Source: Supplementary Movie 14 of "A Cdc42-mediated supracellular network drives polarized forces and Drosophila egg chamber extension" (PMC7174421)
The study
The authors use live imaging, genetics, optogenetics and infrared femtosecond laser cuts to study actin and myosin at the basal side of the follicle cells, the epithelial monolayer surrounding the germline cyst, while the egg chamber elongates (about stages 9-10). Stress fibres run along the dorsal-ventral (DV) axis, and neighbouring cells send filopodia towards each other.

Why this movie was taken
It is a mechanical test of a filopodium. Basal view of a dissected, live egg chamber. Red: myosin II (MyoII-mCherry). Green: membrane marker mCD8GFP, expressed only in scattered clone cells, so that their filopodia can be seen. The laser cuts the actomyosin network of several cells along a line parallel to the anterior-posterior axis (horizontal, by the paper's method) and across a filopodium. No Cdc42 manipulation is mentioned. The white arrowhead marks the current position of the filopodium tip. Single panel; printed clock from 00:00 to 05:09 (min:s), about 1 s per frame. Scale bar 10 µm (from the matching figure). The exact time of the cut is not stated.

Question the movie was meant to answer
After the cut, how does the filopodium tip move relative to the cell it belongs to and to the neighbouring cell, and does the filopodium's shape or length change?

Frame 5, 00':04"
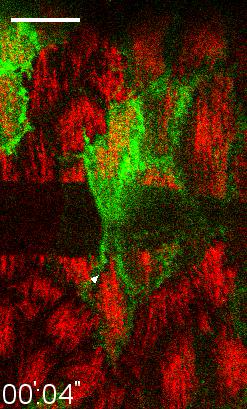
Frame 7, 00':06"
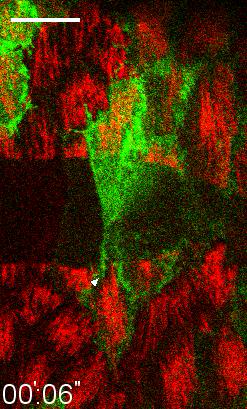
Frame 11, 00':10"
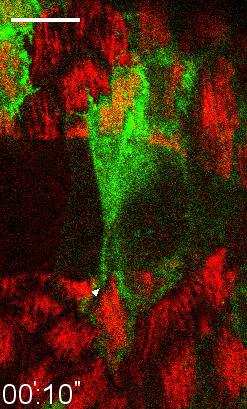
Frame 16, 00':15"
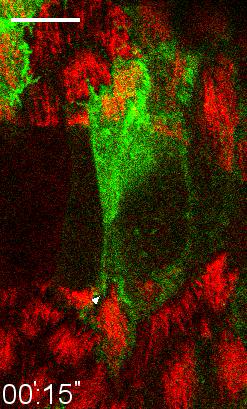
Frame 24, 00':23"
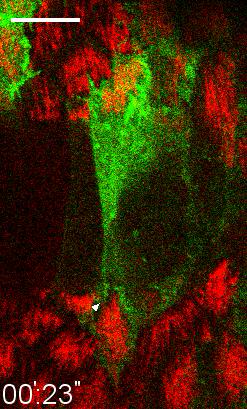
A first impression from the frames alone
Filopodium tip follows the neighbour, not its own cell, while the protrusion stretches several-fold without breaking. Seen: within about 1-2 s of the cut the tip moves with the neighbour's MyoII fibres, while the clone cell's far end recoils the other way. The protrusion grows from about 2-3 µm to about 9 µm by 00:10 and about 12 µm by 01:21, and becomes thin and straight. The tip does not spring back once fast recoil is over. Inference: the tip is mechanically coupled to the neighbour, and membrane can be fed into the protrusion within seconds. A tip held only by its own cell should have withdrawn. Shared matrix attachment is not excluded.

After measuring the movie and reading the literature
Cut cell's protrusion stays attached to its neighbour
In one laser cut across a thin protrusion between fly egg-chamber cells, the protrusion's tip moved away with the neighbouring cell and the protrusion was drawn into a long thread, which is what the paper itself reports from this movie.

Two limits come first. This is one filopodium, one cut, one movie, and no other movie opened (0 of 4) repeats the test. Tests that would separate a cell-cell bond from other links (free filopodia, labelled matrix, cadherin or integrin loss, a second cut) cannot be run here.

Follicle cells pull hard along the dorsal-ventral axis and push thin filopodia into one another. If a filopodium is fixed to its neighbour, cutting across it should carry the tip away with the neighbour. It does. Between frames 3 and 4 a gap opens across several cells. By frame 11 the marked tip has moved 6.7 µm one way and the clone's own myosin 8.7 µm the other. With the arrowhead masked, membrane near the tip moves 6.2 µm and the top of the neighbour's fibres 6.1 µm. The bridge grows from about 2.5 µm (by eye) to 14.0 µm at frame 82 without a break. Later the tip springs back 3.3 µm within frames 263-267 while the neighbour stays put, so the attachment probably fails.

The interpretation holds only in part. Coupling to the neighbour's side is supported for this filopodium, but a special anchor is not shown. Tissue far to the left moves the same 6.2 µm by frame 11, and the neighbour's other green border moves 5.8 µm. In Movie 11 three ordinary borders bridge a widening gap without breaking. The neighbour is weakly GFP-positive, so part of the strand may be its own membrane.

The suggestion that membrane is fed in within seconds came out negative. From frame 5 to frame 16 the strand lengthens from 44 to 65 rows, its green per row falls from 581 to 387, and the total stays at about 25,000. That fits existing membrane drawn thin. A later rise to about 36,000 is uncontrolled for focus, and is lost afterwards.

A moving matrix is less likely but not excluded: cut-line marks in Movie 11 mostly stay still while myosin recoils, but what they sit on is unknown, and some dots in the main movie drift several pixels. A stationary bar near the cut line suggests later pinning.

The paper reports the observation and the anchor reading in its text and in Fig. 7i, under 'Anchorage' and 'Release', naming E-cadherin as presumed and leaving matrix open. A review repeats it. What is left is a measurement and a caution, so the interest is low.

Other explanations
1. The strand is mainly shared border or the neighbour's own membrane: about 20% as the main component. For: the neighbour is GFP-positive and its outline is continuous with the strand; its other border moves alike; Movie 11 borders bridge alike. Against: a short bright protrusion is there before the cut, and the strand is continuous with the bright clone.
2. The tip is held by basement membrane moving with the tissue: about 10%. Against: cut-line marks and a spot in Movie 11 stay within about 2 px for most of 60 s while MyoII edges move about 130 px each; one mark's detected peak wandered 4-5 px. What the marks sit on is unknown. In the main movie dots are not all fixed: dot 1 stays at 231-233 px after frame 31, but dot 2 ranges 260-270 and dot 3 255-262. For: cells carry integrin adhesions (established knowledge), and the authors leave matrix open.
3. Membrane pinned at the cut line by the laser: about 30% as a later contributor. A green bar at y 212-215 is stationary at frames 31-306. It is not seen as a separate object before the cut, where bright clone covers the site, and it does not explain the tip's first seconds.
4. Annotation or drift artefact: under 5%. Tracking with the arrowhead masked agrees, and the two sides move in opposite directions.

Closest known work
Nearest: PMC7174421 (opened, the source): same movie, same observation, same anchor interpretation and same reasoning. Left as new here: only the numbers, the equal motion of tissue away from the contact, and conserved strand fluorescence in the first seconds; all from one event.
PMC7961075 (opened; review): restates that filopodia can mediate cell-cell coupling and function as anchors, and that cross-talk with cell-matrix adhesion needs work.
PMC7263567 (opened): integrin loss in follicle cells, UV cuts of basal borders, more protrusions; no stretched filopodium in the passages read.
PMC9616887 (opened): Xenopus filopodia pull on epithelial vertices; cuts were of junctions in the passages read.
PMC6689027 (abstract only): pulling filopodium tips with trapped beads gives sustained growth; matrix-coated beads on cultured cells.

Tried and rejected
An earlier reading, that excess green per row stays constant (frames 9-82) and so supports membrane inflow, was dropped: it skipped frames 5-8 and the failed frames, and the fixed-start measure shows per-row intensity falling with a flat total in frames 5-16. Automatic strand length failed wherever neighbour membrane passed the threshold (negative values in a check, discarded; only frames with a base near y 208-218 used). The lower-left and right red tracks reach their search limit after about frame 121-151 and were not used after that. Movies 8 and 12 gave no filopodium spanning a cut; puncta in Movie 13 were seen but not tracked.

